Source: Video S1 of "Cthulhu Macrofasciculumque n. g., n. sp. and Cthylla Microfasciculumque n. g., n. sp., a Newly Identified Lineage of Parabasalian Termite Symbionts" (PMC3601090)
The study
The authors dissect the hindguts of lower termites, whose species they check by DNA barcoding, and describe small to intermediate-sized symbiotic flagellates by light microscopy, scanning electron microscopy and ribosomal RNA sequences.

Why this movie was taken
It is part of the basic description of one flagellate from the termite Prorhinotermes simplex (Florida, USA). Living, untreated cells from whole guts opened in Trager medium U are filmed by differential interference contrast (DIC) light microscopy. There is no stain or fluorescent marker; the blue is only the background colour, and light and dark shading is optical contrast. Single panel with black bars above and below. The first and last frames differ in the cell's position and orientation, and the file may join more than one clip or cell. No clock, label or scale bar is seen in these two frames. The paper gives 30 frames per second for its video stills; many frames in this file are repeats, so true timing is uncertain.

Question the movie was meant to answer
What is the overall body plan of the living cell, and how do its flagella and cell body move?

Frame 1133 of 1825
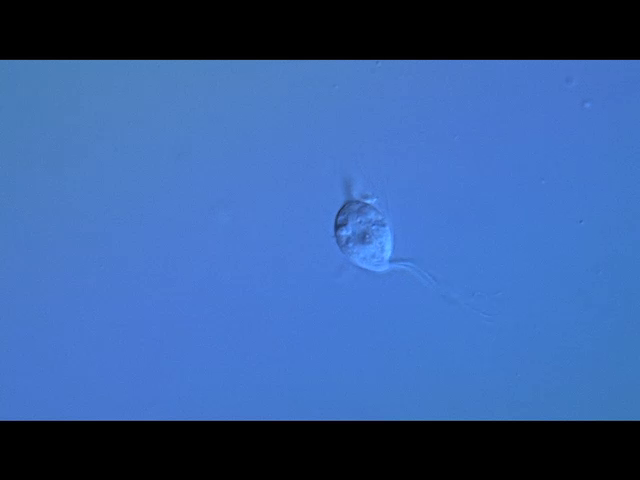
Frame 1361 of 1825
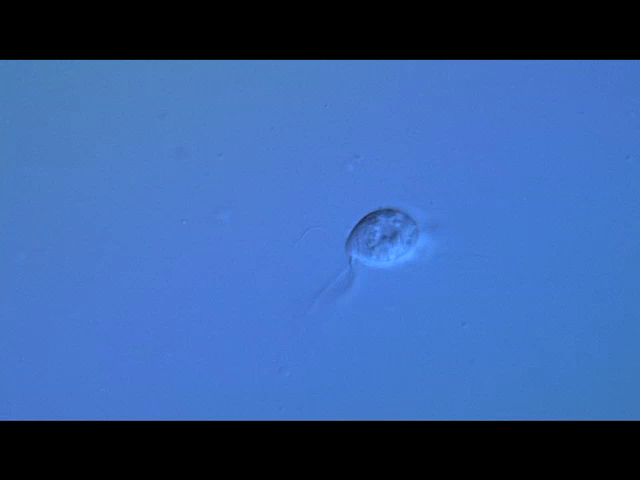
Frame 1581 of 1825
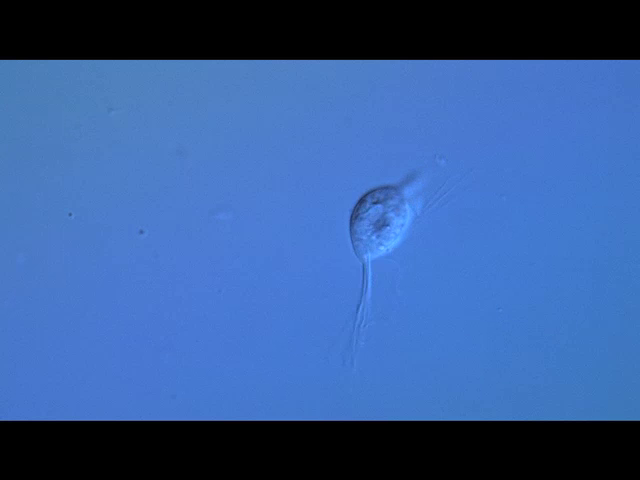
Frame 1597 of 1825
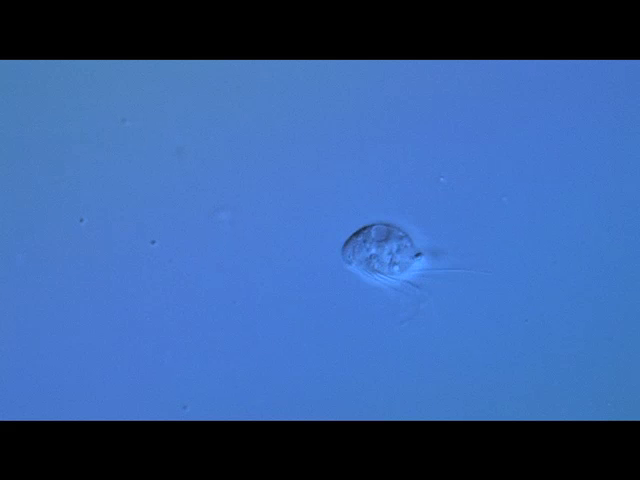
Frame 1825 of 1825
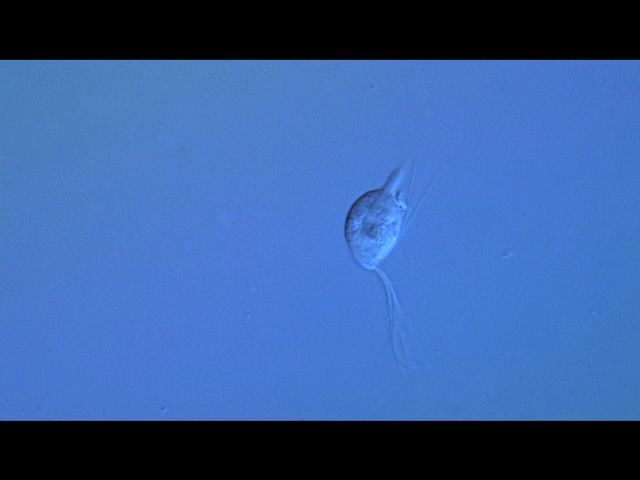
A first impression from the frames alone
A second, rear-directed set of straight strands stays back while the anterior bundle beats. Seen: straight fine strands lie rearward on the swept flank while the main bundle reaches ahead (939, 1199, 1355, 1581, 1825). At 1095 and 1251 they are straight while the bundle is curved in mid-sweep. At least two or three lines appear in several beats. Established: many parabasalids have one recurrent flagellum, and more than one strand does not fit that simple plan. Inference: the flagellar apparatus may be divided into a beating bundle and a quieter trailing set, or some anterior flagella may skip recovery. A passive set could steady the cell or add drag on one side, which would favour turning. The insertion of these strands is never visible.

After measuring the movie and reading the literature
Some flagella stay back while the bundle beats
In one filmed cell of a termite-gut microbe that swims with a bundle of about twenty flagella, at least two straight threads were measured pointing backwards in 11 of 24 beats while the main bundle was forward, although the published description allows for at most one backward flagellum; what holds them back was not tested.

Two tests that the interpretation needs could not be run: single strands cannot be followed from beat to beat, and their insertions are not visible. The finding is therefore a pattern in one cell with an inferred cause.

Cthulhu macrofasciculumque is a parabasalian from a termite gut that swims with one tuft of about twenty flagella, which rolls forward as a bundle and whips back. In the last of four clips, straight strands point backwards on the swept flank while the bundle is in front. Counting line-like peaks behind the body gives two or more on that flank in 11 of 24 beats and in none of 24 on the mirror side (paired p = 0.0003). The same count finds the whole swept-back bundle in 8 of 9 pause frames. The strands are thus not noise or optical doubling.

How long they stay is less sure. Near the end of the forward phase two or more are measured in only 5 of 23 beats, and at least one in 17 of 23, against 6 of 23 on the mirror side. In the clearest beats they last into the next backstroke without their tips drawing in (1085-1097, 1429-1441, 1741-1753). Other flagella are simply late, following as a second hairpin (1577-1581, 1613-1617).

Other cells: the first three clips show by eye no rear strand, one straight strand, or one curly strand by the tail. The count there is 1 of 22, but in clip 2 it found a swept-back bundle in only 2 of 8 frames, so it cannot prove absence. The relative Cthylla shows at most one short rear filament. Clip 4 also beats once per 39 file frames, against about 20-24, with a long rear pause.

The likeliest reading, at about 55%, is that ordinary members of the bundle miss the forward roll. They lie with it in the pause, reach about as far, and the paper's SEM shows a single slot with a divided bundle. Flagella caught on the tail or nearby granule remain possible; the authors suggest this for one flagellum. Late recovery may explain some beats. A separate trailing apparatus has no support. Steering is untested.

The paper reports one possible recurrent flagellum, and otherwise a single unit. New here is more than one rear strand during the forward phase, in one cell. Partial use of a flagellar set is known in an eight-flagellate alga, so interest is modest. High-speed tracking of single flagella, in more cells, would decide it.

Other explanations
1. Bundle flagella caught on the axostylar projection or on the dark granule beside the tail (about 22%). For: the authors raise snagging for one flagellum; the granule lies next to the strands at 1053, 1089, 1277, 1505. Against: strands pass it straight, fan out, and form a V at the flank at 1129 and 1789. Not excluded.
2. A fixed second set, i.e. several true recurrent flagella (about 8%). For: same flank over the clip. Against: SEM shows one slot; other clips show at most one rear strand by eye; paper sees at most one.
3. Late recovery only: the lines are distal ends of hairpins still unrolling (about 10% as the whole account, raised because only 5/23 late frames measure two or more). True for 1497, 1577, 1613. Against: 1057, 1093, 1317, 1433 and 1749 still measure two or three late in the forward phase, and by eye tips do not retract at 1085-1097 and 1741-1753.
4. DIC edges, blended frames or compression (under 2%). Mirror sector 0/24 and 0/23; no double image of body or tail.
5. Pre-division cell or attached spirochaetes (about 3%). No second axostyle or nucleus seen; strands straight, not undulating. Not tested further.

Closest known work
Nearest: PMC3601090 (opened), same organism and movie. It reports one recurrent or snagged flagellum. Left as new: two or more straight rear strands while the bundle is forward, in 11/24 beats of one cell.
PMC7616082 (opened in part): the octoflagellate alga slows by "sequentially deactivating subsets of flagella". Same: part of a flagellar set active in one cell. Differs: green alga, entry into a stop, not repeated beats of a bundle.
PMC8012604 (opened in part): new cristamonads with one recurrent flagellum; no multiple trailing set in the passages read.
PMC7616080, PMC11098555 (abstracts only, not opened): unequal Chlamydomonas flagella.

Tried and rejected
Body segmentation without masking the letterbox edge failed. A Hessian ridge fraction was zero everywhere and is not evidence. The between-clip comparison was withdrawn as proof of absence after the clip 2 positive control gave only 2/8. Repeated-frame timing cannot be tested with every fourth frame. One S2 sheet failed on a path error and was redone. Tracking single strands, finding insertions and an exact strand count were not possible. Literature searches gave nothing closer.

